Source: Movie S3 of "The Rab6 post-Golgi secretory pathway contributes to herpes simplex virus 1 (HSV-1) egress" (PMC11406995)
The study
The authors use fluorescence microscopy of fixed and live cells to ask which cellular membrane traffic pathways new HSV-1 particles use late in infection. Rab6a, a small GTPase, is their marker for the Golgi and for secretory vesicles that bud from it.

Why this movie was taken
It films the two markers together in one living cell. A Vero cell (African green monkey kidney) received an HSV-1 amplicon vector expressing EmGFP-Rab6a (green) and the helper virus HSV-1 OK14, whose capsids carry mRFP-VP26 (red). Imaging began at about 6 h post-infection, at 37 °C, with a 60x objective. The text says TIRF and the figure legend says oblique illumination; both favour a thin layer of the cell near the glass. The three panels appear to be merge (left), green (middle) and red (right). The scale bar is probably 10 µm, as in the matching figure. The paper mentions several minutes of imaging; no frame interval is given and no clock is printed.

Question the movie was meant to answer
Where are the Rab6a and capsid signals in the cell, how does each move over time, and how, if at all, are their positions and movements related?

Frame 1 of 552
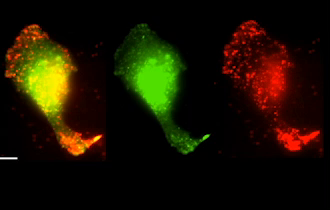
This Vero cell is making two kinds of cargo whose routes may converge. Rab6a, when GTP-bound, sits on Golgi membranes and on the secretory vesicles that bud from them; in uninfected cells, kinesins carry these vesicles along microtubules to sites of exocytosis. HSV-1 capsids assemble in the nucleus, exit to the cytoplasm, acquire an envelope from cellular membranes and leave inside a transport vesicle. The experiment asks whether that carrier bears Rab6a: if so, EmGFP-Rab6a and mRFP-VP26 should travel together, since overlap in a still is not enough.

At about 6 h, Rab6a is concentrated in the cell body, probably the Golgi plus out-of-focus and cytosolic protein; the signal is saturated, so overlap there says little. Small Rab6a puncta, probably vesicles, extend into the broad lamella and the narrow process at the opposite end. Capsid signal already fills the periphery: separate puncta crowd the lamella edge, and a dense mass occupies the process tip, where Rab6a is also present. The diffuse VP26 glow in the cell body is probably nuclear. Puncta on the glass outside the cell could be released progeny or leftover inoculum, so some peripheral puncta may also be surface-bound particles. One frame cannot show which are moving.

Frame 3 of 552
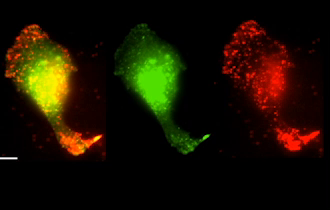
Neither cargo makes a journey that can be followed over these three frames. The capsid puncta along the lamella edge and the dense VP26 mass in the process tip keep their arrangement, as do the brighter Rab6a puncta in the lamella. With no known frame interval, this stillness cannot separate docked or tethered particles from ones that simply had too little time to move.

The one clear difference is in EmGFP-Rab6a, which dims everywhere at once: by roughly a tenth in the lamella and process, while VP26 is almost unchanged. In the cell body the saturated Rab6a area loses about a quarter of its extent and resolves into individual puncta and small clumps along its margin. The larger Rab6a bodies on its lamella side stay in place, so the Golgi is probably not contracting or releasing a burst of vesicles; fast initial bleaching of EmGFP would expose structures already there. These puncta are probably Golgi fragments and vesicles crowded around it, but nothing yet shows capsids travelling with them.

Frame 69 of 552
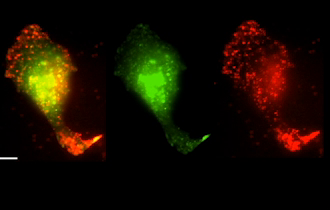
Rab6a carriers are leaving the cell body for the process tip, and one of them carries a capsid. A bright, elongated Rab6a carrier slides about 14 µm along one margin of the process with no capsid signal on it, so Rab6a membrane can make the trip empty. Behind it on the same track comes a smaller Rab6a carrier, and from about frame 48 a VP26 punctum is seen on it; the two move on together for about 4 µm. Kinesin on microtubules is the probable motor, since a process this narrow would hold aligned tracks.

Elsewhere Rab6a marks two kinds of membrane. The large bodies beside the saturated area stay put, as expected of Golgi elements, while most fine lamella puncta are replaced by others. The saturated area shrinks to a compact core as Rab6a dims across the cell, so bleaching, not Golgi contraction or export, remains the best explanation.

About seven in ten capsid puncta in the lamella and process hold position, so they are probably docked, trapped or surface-bound after an earlier journey. The diffuse VP26 glow also fades, probably from bleaching.

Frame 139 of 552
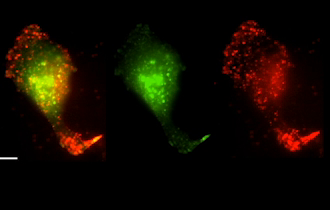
Capsid and Rab6a membrane keep travelling as one unit in the process. The double-labelled carrier now creeps only about 3-4 µm toward the tip, yet both markers stay together throughout, which chance overlap of independent particles would not give. Other cargo moves singly: a Rab6a carrier without capsid runs about 12 µm down the opposite side of the process, and a VP26 punctum covers a similar distance with no Rab6a above background. In the cell body another capsid crosses the diffuse VP26 glow in the opposite direction, about 14 µm toward the lamella, so traffic there is not one-way.

The Golgi-side compartment holds its organisation while fading. The saturated area leaves a compact core and, toward the process, a field of separate round Rab6a bodies that were already partly visible. This looks more like fragmented Golgi with surrounding carriers than one tight ribbon. In other work, HSV-1 disrupts the Golgi, but dispersal is not seen here.

Rab6a bodies overlying the glow stay put, and their overlap may only be membrane superimposed on nuclear VP26. The edge capsids and the tip mass largely hold; the tip resolves into clumps as it dims.

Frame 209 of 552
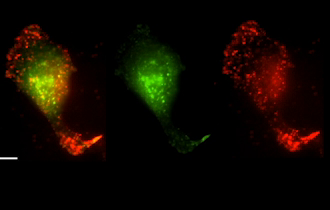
A capsid and its Rab6a carrier now make a long run together to the process tip. After creeping, the double-labelled particle speeds up at about frame 145 and covers some 15 µm in 55 frames, reaching the capsid mass at about frame 200 with both markers still on it. Bright fixed capsids beside this track carry no Rab6a signal, and Rab6a carriers pass along the process without VP26, so leakage between the channels does not explain the pairing. The particle is probably an enveloped virion inside a Golgi-derived vesicle, although a capsid riding on the outside of Rab6a membrane would look the same.

This is not the only one. A fainter capsid leaves the process side of the Golgi core and moves about 16 µm to the process base, with Rab6a on it more often than chance. In the lamella a capsid, also often with Rab6a, moves about 8 µm toward the edge. Others travel with no clear Rab6a: one moves back toward the cell body, and a bright VP26 body creeps along the cell flank toward the process.

The core begins to separate into clumps as EmGFP fades. The larger Rab6a bodies, the capsid cluster at the core's outer edge and most peripheral capsids stay put.

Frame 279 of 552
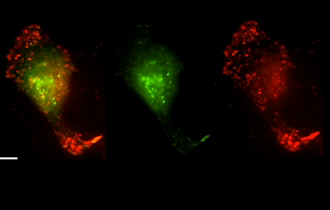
A second double-labelled carrier shows that joint transport to the process tip is not smooth. Capsid and Rab6a move together about 5 µm down the process, reverse by about 2 µm at around frame 245, and then jitter in place, still paired. Brief reversals and pauses are typical of vesicles on microtubules, through opposing motors or local obstacles. Nearby, a Rab6a carrier without capsid runs about 10 µm toward the tip. On the cell flank, the bright VP26 body stops at about frame 265 and turns back; no Rab6a stands out on it against the bright cell-body haze.

Rab6a carriers also reach the lamella, although the pool there keeps fading. At the lamella neck, Rab6a puncta come and go among capsids that mostly hold position, and by the end of the interval a small bright group stands there, partly double-labelled. Brightening against general bleaching suggests membrane gathering in the thin illuminated layer. In uninfected cells, Rab6 vesicles fuse at preferred cortical sites (PMC6605799), so this may be one, but no fusion can be seen with these markers.

The Golgi-side core and its adjoining capsid cluster stay put. The process tip retains both markers, with Rab6a most concentrated in its narrow end.

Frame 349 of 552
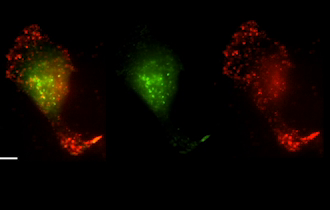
Capsids and Rab6a travel together toward both ends of the cell. In the lamella, one bright double-labelled punctum moves about 5 µm toward the lateral edge, with both markers on it at most positions. In the process, the paired carrier that had been jittering moves on about 5 µm at around frames 290-310 and then halts at the border of the tip mass, still double-labelled. In related pseudorabies virus, virion-carrying vesicles pause at the plasma membrane for several seconds before fusing (PMC4256261); this halt fits docking, but with VP26 and Rab6a alone release cannot be told from waiting.

A dimmer capsid creeps about 8 µm down the process with less certain Rab6a, and the bright VP26 body on the cell flank continues back toward the lamella, so not every moving capsid shows the marker.

At the lamella neck, the Rab6a group is brightest at about frame 293 and essentially gone by about 315, while the bright capsid beside it remains. The membrane has probably left the thin illuminated layer, moved off or fused; the persisting capsid argues against that particle having left with it. The large Rab6a membranes near the Golgi stay anchored, and the process tip keeps both markers.

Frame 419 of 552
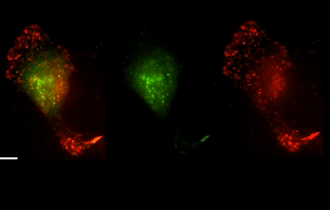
Transport to the process tip continues, but fading Rab6a makes the carriers harder to identify. One capsid runs about 7 µm down the process, turns at around frame 385 and backs up about 4 µm. Rab6a lies on it in about half of the frames, more than chance gives, so a Rab6a carrier is likely but not secure. The carrier that halted at the edge of the tip mass keeps both markers as it creeps inward. In the lamella the double-labelled punctum advances another 4 µm or so and nears the edge. A further capsid travels about 18 µm round the far margin of the VP26 glow toward the process; Rab6a on it is not clear.

Rab6a in the process shaft is now close to the display's black level, so capsids that look unlabelled there are not evidence against Rab6a transport.

Around the Golgi, one irregular Rab6a body between core and process keeps capsid signal on or against it, as do parts of the core's outer edge. These could be envelopment sites or loaded carriers waiting to leave, but stacking at different depths would look the same. The tip and lamella-edge accumulations hold.

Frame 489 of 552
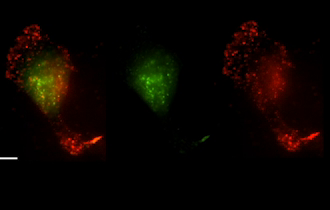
Capsids still leave for the process tip although the cell's accumulations look unchanged. One VP26 punctum runs about 13 µm down the process, nearly to the tip mass. No Rab6a is detectable on it above chance, but the shaft has lost almost all its EmGFP signal, so this could be a bleached Rab6a carrier or one of another kind. At the border of the tip mass, a capsid that still carries Rab6a slides about 4 µm deeper, which shows that the paired state can persist after arrival. Over the diffuse VP26 glow, a capsid becomes distinct late on and starts moving toward the lamella.

The capsid spot on the core's outer edge and the one on the irregular Rab6a body toward the process hold position and stay double-labelled. Such persistence fits anchored membrane better than carriers in transit. It does not prove envelopment, and capsids lying above or below the Golgi would look the same.

The lamella-edge and process-tip accumulations persist. Rab6a at the tip is now visible mainly in its narrow end.

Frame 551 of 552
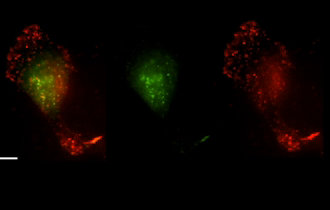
The infected cell ends the movie still moving cargo between stable accumulations. Inside the process tip, a VP26 punctum shifts about 7 µm deeper with Rab6a on it well above chance, so paired movement is detectable even after heavy bleaching. Along the cell flank, a bright capsid moves about 7 µm toward the process, and another crosses the VP26 glow toward the lamella; neither shows clear Rab6a. Near the process base, a capsid-rich punctum with Rab6a brightens and then weakens without leaving, and a small Rab6a carrier moves about 8 µm from there back into the cell body. Rab6a traffic is therefore not strictly outward.

The double-labelled spots on the core's outer edge and on the irregular body toward the process persist, as does the bright Rab6a body over the fading VP26 glow, where no distinct capsid stands out. The lamella-edge and process-tip accumulations remain, so no large-scale export or redistribution is visible.

In related pseudorabies virus, Rab6a marks vesicles that carry virions to exocytosis (PMC4256261). Joint movement here fits the same route, but fusion would need a separate reporter, because VP26 stays fluorescent before and after release.

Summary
This HSV-1-infected cell sends capsids outward, some of them visibly together with Rab6a membrane, into peripheral accumulations that were already large at frame 1. Only frame numbers give timing, because no interval is known; distances assume a 10 µm bar. Capsids lined the lamella edge and packed the process tip from the start, so much outward transport had probably happened earlier, although some puncta may be surface-bound particles. From frames 1 to 279 the saturated Rab6a area resolved into a clumped core and separate bodies, most simply because EmGFP bleached; the companion film of an MRC5 cell without active infection shows a similar shrinkage. At about frames 48–200 a double-labelled particle travelled some 22 µm down the process to the tip. A second, at about 209–310, advanced, reversed, paused and advanced again. A third crossed the lamella toward its edge at about 290–415. Rab6a carriers without capsids, and capsids without detectable Rab6a, moved too. Over each stretch of about 70 frames, roughly seven in ten capsid puncta held position, and neither peripheral accumulation dispersed.

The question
The movie answers most of it. Location: Rab6a is densest in the Golgi region, capsids are densest at the lamella edge and process tip, and both occupy the tip (frames 1–551). Movement: large Rab6a bodies and most capsids stay put, while small Rab6a puncta in the lamella turn over quickly. In the process, capsid runs go almost entirely toward the tip; in the cell body and lamella they go both ways. Relation: several capsids and Rab6a carriers share the same path, pauses and reversals, best at about frames 48–200 and 209–310 in the process and 290–415 in the lamella. On the first, Rab6a accompanied the capsid at about 83% of its positions, against about 20% when the two records were shifted in time. Bright capsids without Rab6a and Rab6a carriers without VP26 rule out channel leakage as the cause. So at least some capsids are co-transported with Rab6a. What fraction is unknown, because Rab6a bleaching and the bright cell body hide carriers, and fusion is not reported.

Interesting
1. Capsid runs in the process are outward, with only short reversals, whereas capsids in the cell body move both ways. The process may hold microtubules of one polarity, or its tip may trap what arrives. Confidence is high in the direction, low in the cause. Imaging a microtubule plus-end marker with capsids would test it.

2. Capsids accumulate at opposite ends of the cell, and double-labelled carriers halt at or beside these sites. In other work, HSV-1 particles exit singly and gather at preferred sites (PMC10883806). Released virions held on the surface, docked carriers or blocked cargo could all contribute. Confidence is high in the distribution, low in the explanation. A pH-sensitive viral glycoprotein would report fusion, and antibody on unpermeabilised cells would identify surface virions. Rab6a also persists longest in the narrow process tip; the MRC5 cell without active infection keeps a bright process tip too, so virus need not be the reason.

3. Capsids stay against the core's outer edge and an irregular Rab6a body (clearest at 419–551), but across the cell body fixed overlap is hardly above chance. These may be envelopment sites, or capsids above or below membrane. Earlier work found that Rab6 is needed for HSV-1 envelopment but proposed that it delivers glycoproteins to the surface, with wrapping by membrane retrieved from there (PMC4345966), so contact with the Golgi alone is weak evidence. Confidence is moderate that the contacts last, low that envelopment occurs there. Correlative electron microscopy would show the membrane.

